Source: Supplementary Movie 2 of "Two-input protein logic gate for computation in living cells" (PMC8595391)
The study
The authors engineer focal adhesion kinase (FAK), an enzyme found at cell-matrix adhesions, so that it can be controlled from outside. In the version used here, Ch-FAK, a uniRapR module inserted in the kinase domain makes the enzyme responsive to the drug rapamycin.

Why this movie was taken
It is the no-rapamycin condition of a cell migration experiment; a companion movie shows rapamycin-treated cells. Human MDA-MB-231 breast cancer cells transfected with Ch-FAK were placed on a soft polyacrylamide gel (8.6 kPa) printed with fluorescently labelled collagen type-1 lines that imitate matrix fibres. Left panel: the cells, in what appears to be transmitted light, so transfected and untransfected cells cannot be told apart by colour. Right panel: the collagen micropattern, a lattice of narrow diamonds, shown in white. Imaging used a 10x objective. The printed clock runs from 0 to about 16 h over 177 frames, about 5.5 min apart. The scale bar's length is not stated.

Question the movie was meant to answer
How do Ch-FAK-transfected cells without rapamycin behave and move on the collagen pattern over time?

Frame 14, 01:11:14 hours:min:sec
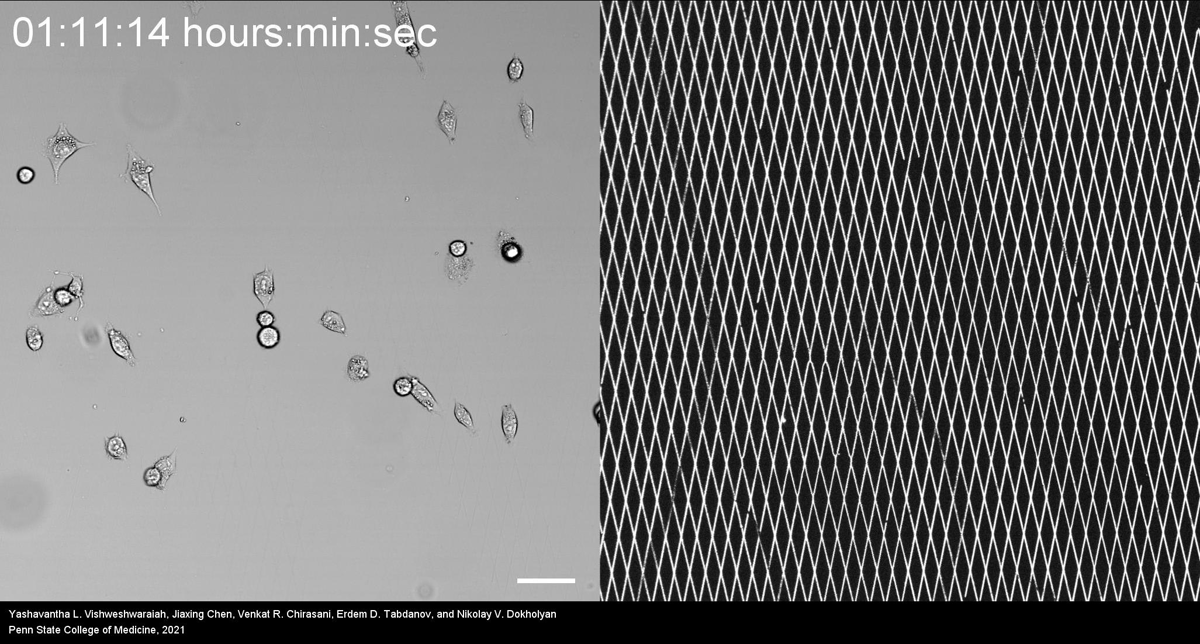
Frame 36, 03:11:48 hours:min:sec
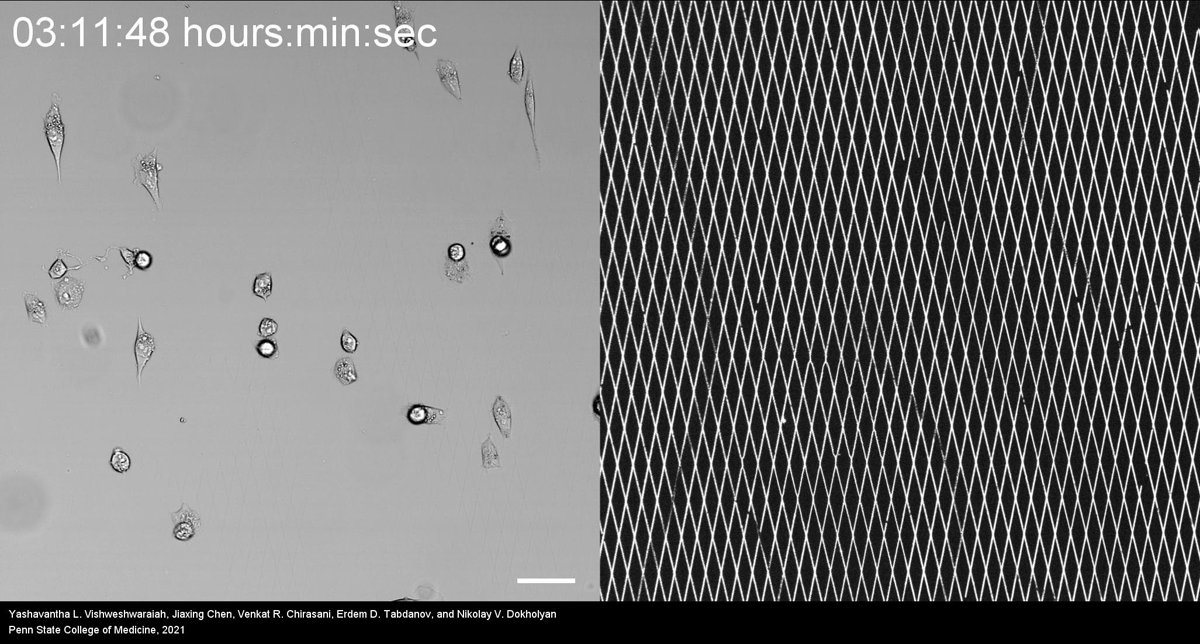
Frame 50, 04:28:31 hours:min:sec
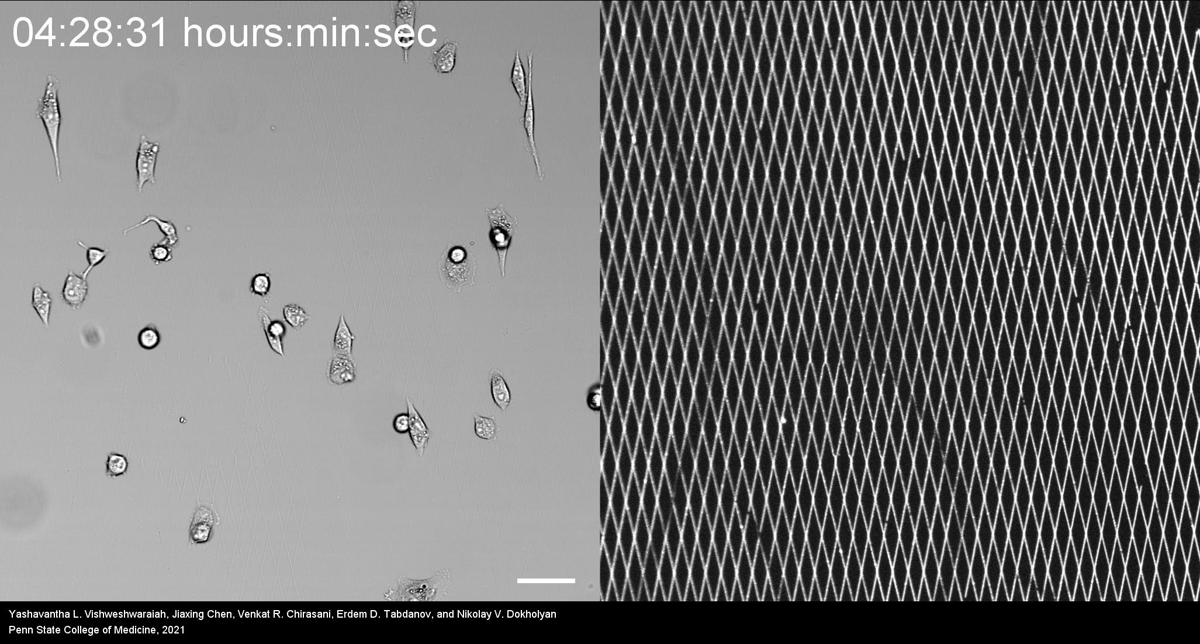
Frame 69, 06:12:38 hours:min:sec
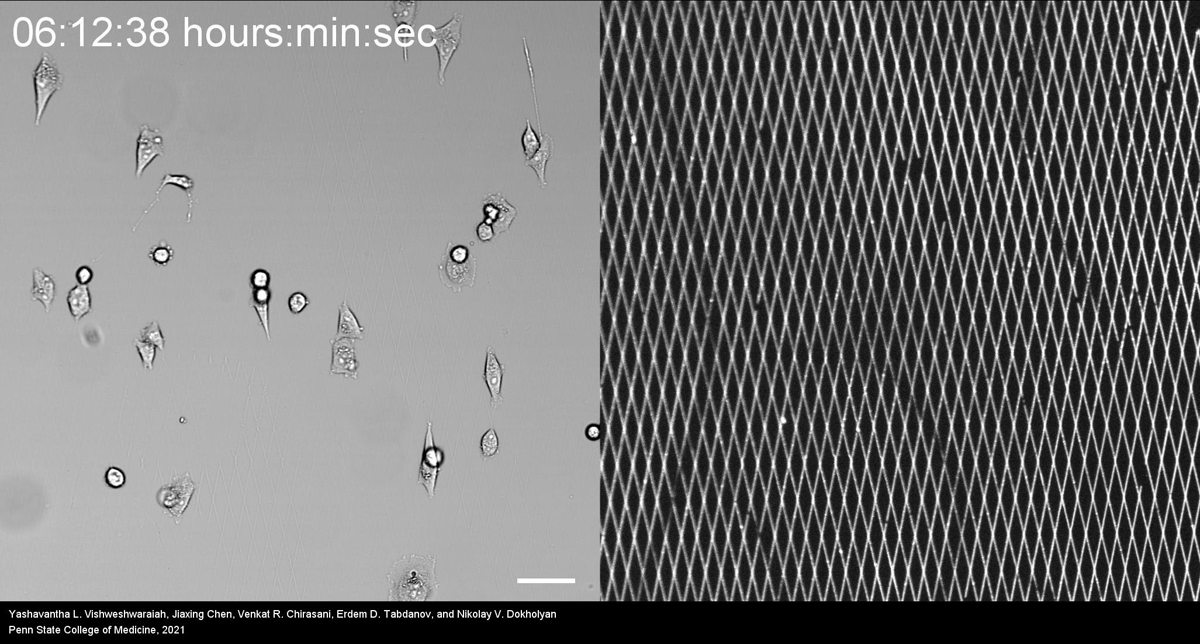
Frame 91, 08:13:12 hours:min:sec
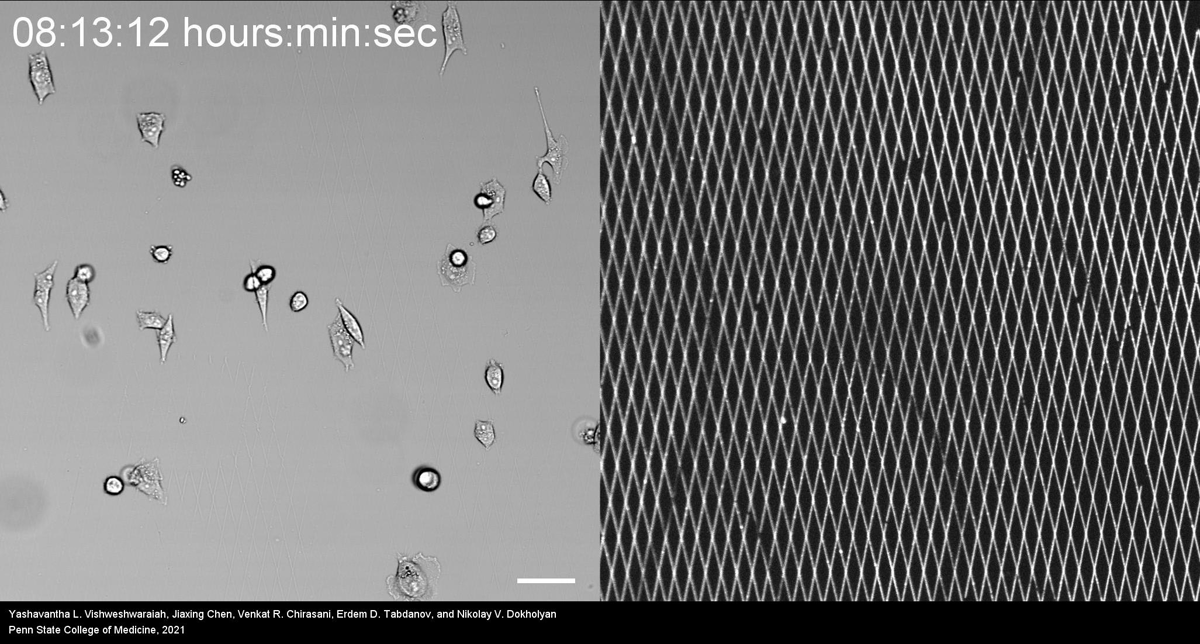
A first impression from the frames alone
The most persistent traveller makes an out-and-back journey, obliquely across the lattice and while poorly aligned. Seen: relative to a small immobile particle on the gel, this cell moves several round-cell diameters down and sideways from about frame 11 to frame 46. It fans out around frame 56, then travels back obliquely at least as far by about frame 121. It stays broad and multi-cornered for most of this and tapers into an elongated shape only around frames 131-145. The best aligned spindles move much less. The notes followed the two legs under different names, so the summary's 'little sustained migration' understates this cell. Inference: alignment and travel may be partly uncoupled here, with cells bridging several lines keeping a mobile lamella while single-line spindles are held by balanced end anchors. It is one cell, and whether it expresses Ch-FAK is unknown.

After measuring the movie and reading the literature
A cancer cell wanders across its guide lines
One compact breast cancer cell (1 of 11 tracks spanning the whole movie) really does make an oblique out-and-back trip across the printed collagen lines, but no link between shape and speed was found in the other cells, and sideways travel on this kind of grid has already been published.

What could not be tested comes first. Neither adhesions nor Ch-FAK can be seen, and the rapamycin movie is too crowded for reliable tracking, so the cause of this journey is open.

The journey itself is real, in one cell. I followed it with no step above 7 px while a particle on the gel stayed put from frame 9. It moves 77 px down and right by frame 46, reverses, and goes 105 px up and left by frame 121. Its headings, 35 and 50 degrees from the lattice axis, lie far outside the 11-13 degree tilt of the lines, and it crosses several of them. It stays compact and elongates only after about frame 135. Of 11 near-full-length tracks it has the longest path and span.

The inference drawn from it is not supported. Two elongated cells span 89 and 93 px, along the axis. In the active first half, with this cell set aside, compact, intermediate and elongated cells move about equally (9.5, 8.6 and 9.7 px per 66 min; rho 0.04; 17 cells), and the per-cell trend, not significant, favours elongated ones. The test is small and segmentation imperfect, so it does not prove equality. The late halt on elongating is confounded, because the whole field slows about five-fold while round objects rise from 31% to 90%. The broad lamella does not consistently lead. Nor is sideways movement unique: 2 of 13 other cells move more across than along the axis, one of them a spindle that rounds up and becomes two cells. In the rapamycin movie, about 3 of 8 viewed oblique candidates look like single continuous cells. The round body may be a second cell, since early frames show two outlines.

I infer, without showing it, that a compact cell touching several closely spaced lines can step between them and turn back, as these cells ordinarily do.

The source paper does not discuss this, but one of five control tracks in Fig. 3e is oblique and looping; its shape differs from this cell's. Supplementary Figs 6 and 7 show fibroblast stills only. A 2023 paper with the same cell line and the same 15 um, 22 degree grid design states that cells can move transversely to the grid axis, and that symmetric spindles on single lanes often stall in a tug-of-war (PMC10625109). All that is left as new is one anecdotal path.

Micrometres rest on the 15 um pitch, and the 16 h clock disagrees with the 8-10 h in Methods, so absolute speeds are unsafe.

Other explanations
1. First reader's idea, mobile lamella bridging lines against end-anchored spindles. As a general rule in this movie, about 10%. Against: no shape-speed relation (17 cells); tracks 1 and 2 travel 89-93 px; late stopping is confounded with general decline; a spindle-shaped cell also shifts sideways (track 8). The broad lamella is not consistently in front: the dense body is on the leading side at frames 13-24 (5.6 px ahead) and 60-80 (4.4 px), but about level at 24-36 and behind at 36-60 (later values contaminated by the neighbour). For: this cell itself is fastest while compact, and stalling of spindles on 1D lanes is published.
2. The round body is a second cell riding on a spread cell. About 25%, compatible with the main explanation. For: two distinct outlines at frames 5-30. Against: outlines merge by frames 42-56 and only a blurred dome persists. No nuclear label.
3. Attraction to the round neighbour on the return. About 10%. It touches it around frames 84-100 and moves past. One event, no control.
4. Identity swap, drift or panel misregistration. Under 2%: refuted by checks.
5. Ch-FAK state of this cell. Cannot be tested.

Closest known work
PMC10625109 (opened), Dynein-Powered Cell Locomotion Guides Metastasis of Breast Cancer, 2023. Same: MDA-MB-231, collagen rhomboid grid with 15 um pitch and 22 deg crossing, 8.6 kPa gels among those used. It states that cells on grids show 'substantial directional flexibility by also being able to move transversely to the anisotropy axis', that control cells have a compact polygonal shape, and that symmetric spindles on 1D lanes often enter a 'tug-of-war' that stalls migration. Different: no Ch-FAK, no single out-and-back case, and stalling is compared between 1D lanes and grids. Left as new: only this one anecdotal out-and-back path.
PMC11062138 (opened), review of 1D migration: spontaneous reversals and moving/spread state transitions in MDA-MB-231 on lanes; strictly 1D.
PMC5997297 (opened), contact guidance depends on cell cycle in MDA-MB-231: a possible source of cell-to-cell variation; no rhomboid grid.
PMC7357833 (title and opening only), contact guidance from gap avoidance on parallel lines.

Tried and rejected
First segmentation merged neighbours and failed in Movie 3. The first target track fused with the round neighbour around frames 85-133, giving a false jump near frame 130. A first correction jumped to the neighbour and lost frames; discarded and redone. Movie 3 automatic spans up to 213 px come from tracks with visible identity swaps and are not used; two cells there looked continuous and axial. Track 7, an apparently faster sideways traveller (span 126 px in 44 frames), is a round cell leaving a cluster with a crescent-shaped partner; identity uncertain, so it neither counts nor is excluded as a rival for farthest traveller. My earlier statement that the target was the only full-length cell of its kind was too strong: track 8 also moves sideways, though without an out-and-back path. The all-object correlation of displacement with aspect ratio (rho 0.31) and the attached one without the target (rho 0.20, p 0.04) both point against the first reader, but mix in immobile round cells and the field-wide decline; the time-matched test replaces them. It keeps some segmentation merges (track 8 includes a division), so its null is weak evidence.

